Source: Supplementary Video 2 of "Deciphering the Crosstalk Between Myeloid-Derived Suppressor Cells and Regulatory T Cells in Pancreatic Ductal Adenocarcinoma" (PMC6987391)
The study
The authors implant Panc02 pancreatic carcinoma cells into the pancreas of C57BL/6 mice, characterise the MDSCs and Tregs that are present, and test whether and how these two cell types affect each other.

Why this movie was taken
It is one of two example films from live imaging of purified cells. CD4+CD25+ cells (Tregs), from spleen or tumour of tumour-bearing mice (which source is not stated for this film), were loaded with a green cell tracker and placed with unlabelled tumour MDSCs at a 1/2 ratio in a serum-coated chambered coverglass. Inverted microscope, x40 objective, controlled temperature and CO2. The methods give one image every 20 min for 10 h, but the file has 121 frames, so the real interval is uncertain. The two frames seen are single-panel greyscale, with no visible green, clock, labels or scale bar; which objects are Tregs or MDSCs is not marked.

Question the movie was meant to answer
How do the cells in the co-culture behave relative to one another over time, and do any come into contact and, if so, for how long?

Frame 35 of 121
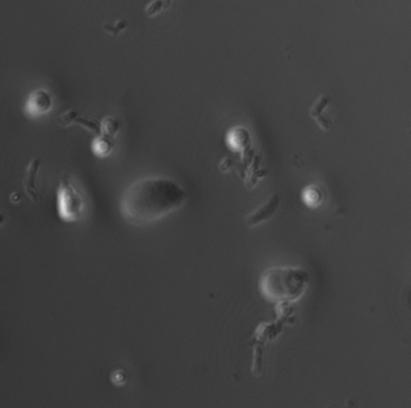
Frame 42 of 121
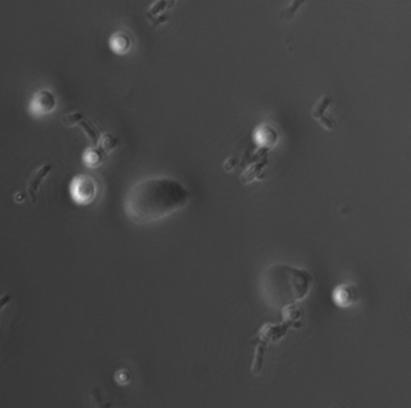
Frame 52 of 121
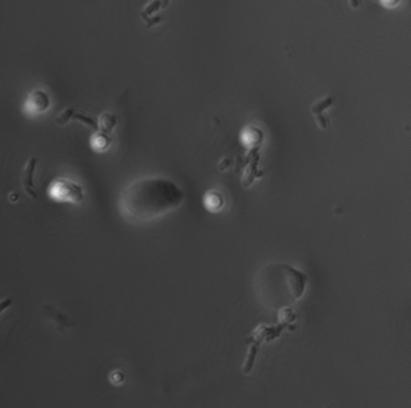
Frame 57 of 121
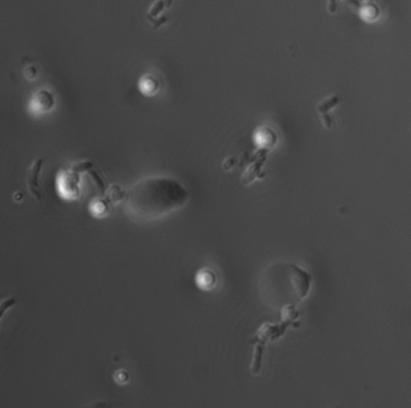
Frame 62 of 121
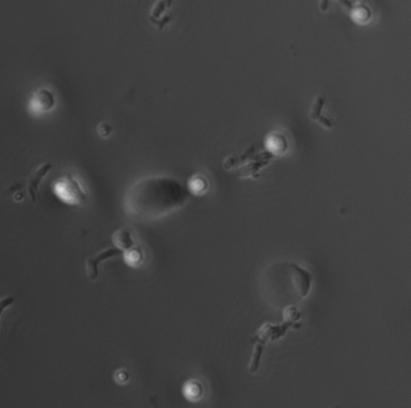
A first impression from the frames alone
A cell balloons within a few frames, then stays as an unruptured sac with an angular cap of contents. Seen: a refractile sphere at 31 is a pale lopsided sac by 35. A round or ring-like inclusion is visible at 35-38. From about 45 the contents form a sharp-cornered cap on one side, and the outline survives to 121, even after the chain is pulled away between 75 and 79. Inference: a membrane lifted off a collapsed, still cross-linked nucleus and cytoskeleton fits one large terminal bleb better than isotropic osmotic swelling. The long-lived envelope is the odd part, because a lysed cell often collapses or sheds its membrane. Killing by the attached small cell is unproven, since that contact long predates the change. A large bleb on a living cell is not fully excluded.

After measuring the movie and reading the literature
Dying cell swells into a long-lasting pale sac
One round cell in the dish loses its bright, dense look within a few frames, swells on one side into a pale sac, and then stays almost unchanged, with its contents gathered in a corner, for the rest of the film.

One cell is at issue: 1 of 4 bright-cell boxes in this film and 0 of 4 in the other phase film. Nothing in the files can test viability, DNA, membrane integrity or cell type, so cause and mechanism are open.

What is seen is clear. A refractile cell above a chain of debris-like bodies stays bright for 32 frames. At 33-34 a lobe appears on its left; by 35 it is a pale lopsided sac with a ring-like inclusion; by 42-50 the contents form an angular cap on the right. Bright pixels fall from 576 to 0 between frames 32 and 38 and do not return. The late outline is nearly circular and persists to 121, after the chain drifts away at 74-79. The area is up about 1.8-2.4 times by the better measures, but other measures gave less: fits at 35-80 were only 17-20.6 px against 16.3 before, and halo-to-halo width grew by only about a fifth.

Focus alone does not explain it. Focus did shift near 33-35, dimming one neighbour by about a fifth, but neighbours stay refractile, and another focus jump at 70 leaves the sac a sac. Only one neighbour box was a true control at the event.

The best biology is lytic death through a large bleb: cytosol is diluted or lost, a compact residue remains, and the envelope does not collapse. This is inference. Label-free and confocal work shows similar forms. The first reader's description holds, but 'unruptured' is not shown, and a bleb is not an alternative to osmotic swelling. Lasting ballooned remnants are known when NINJ1 is blocked or glycine is present; untreated macrophages usually burst to shrunken corpses.

A living flattened cell is not excluded: the central oval in this film turns flatter yet keeps moving, and one cell in Video_1 goes from pale to refractile. Killing by the attached body is unlikely, as contact starts about 30 frames earlier and Tregs go with better MDSC survival in Fig 5C. MDSCs alone were 39.3% alive at 24 h, so a death here would be ordinary, if this cell is an MDSC.

Video_1 does not repeat the event, but contains a ghost-like cell and a blebbing, shrinking one. The source text passages read and the figures opened (Supplementary Fig 3, Fig 5) do not report it. Verdict: real, single, probably ordinary cell death with a neat persistent remnant.

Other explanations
1. Focus change only: about 2%. A focus shift does occur at f33-35 and dims a neighbour by about a fifth, but the f70 jump does not restore the sphere.
2. Living cell with a giant bleb or spreading/flattening: about 13%. For: the central oval turns from contrasty to flatter at f13-14 when touched and keeps moving and turning to f24, and a cell in Video_1 goes from pale to refractile between f1 and f17, so paleness can reverse and is not death. Against: no recovery or visible shape change from about f50 to f121, and the contents become an angular cap.
3. Killing by the attached small body: about 3%, untested. Contact begins about 30 frames earlier; the body looks like debris joined to rods; Tregs go with more live MDSCs in Fig 5C.
4. NETosis: about 2%. Nuclear swelling and release would be expected (established knowledge); here contents compact, but no DNA dye.
5. Isotropic osmotic swelling: early growth is one-sided, but the late outline fits a circle to about 0.5-1.2 px, so osmotic inflation of a bleb fits. Bleb and osmotic swelling are not exclusive.

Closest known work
Nearest: PMC6994697 (opened), label-free imaging of lytic death with persisting large blebs and swelling leading to rupture. Same: label-free, large lasting bleb. Differs: adherent epithelial lines, drug-treated, rupture follows.
PMC10307625 (opened): wild-type macrophages form bubble-like herniations that burst to shrunken corpses; NINJ1-blocked or Ninj1-/- cells keep a persistent bubble. Same: lasting bubble. Differs: nigericin trigger, defined block.
PMC9754625 (opened): glycine sustains ballooned morphology of pyroptotic macrophages.
PMC6294780 (opened): balloon protrusions and nuclear rounding/condensation at membrane failure; volume up 30-50% before lysis. Differs: confocal with dyes.
PMC5216131 (opened): DFNA5-dependent ballooning in secondary necrosis.
PMC5752838 (opened): review; little swelling and flattening in pyroptosis versus explosive necroptosis.
Left as new: only one unlabelled example in an MDSC/Treg co-culture.

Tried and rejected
Circle fits at f35-80 (17-20.6 px) were set aside because of the attached chain, and the averaged pre-event profile (11 px) because its centre was poorly found; both disagree with the 16.3 to 25 px figure and are reported as such. Chain contrast failed as a focus proxy. One fixed box for the bottom ball was off target. Two of three neighbour boxes were not occupied by a bright cell at the event, so are weak controls. Video_1 detector minima were 0.71, 0.57, 0.42 and 0.21; the 0.21 is a gradual loss with dark blobs and no sac, and the others are early changes seen with settling and passing objects, not sacs. A search for MDSC-specific ballooning found nothing relevant, which is weak evidence.

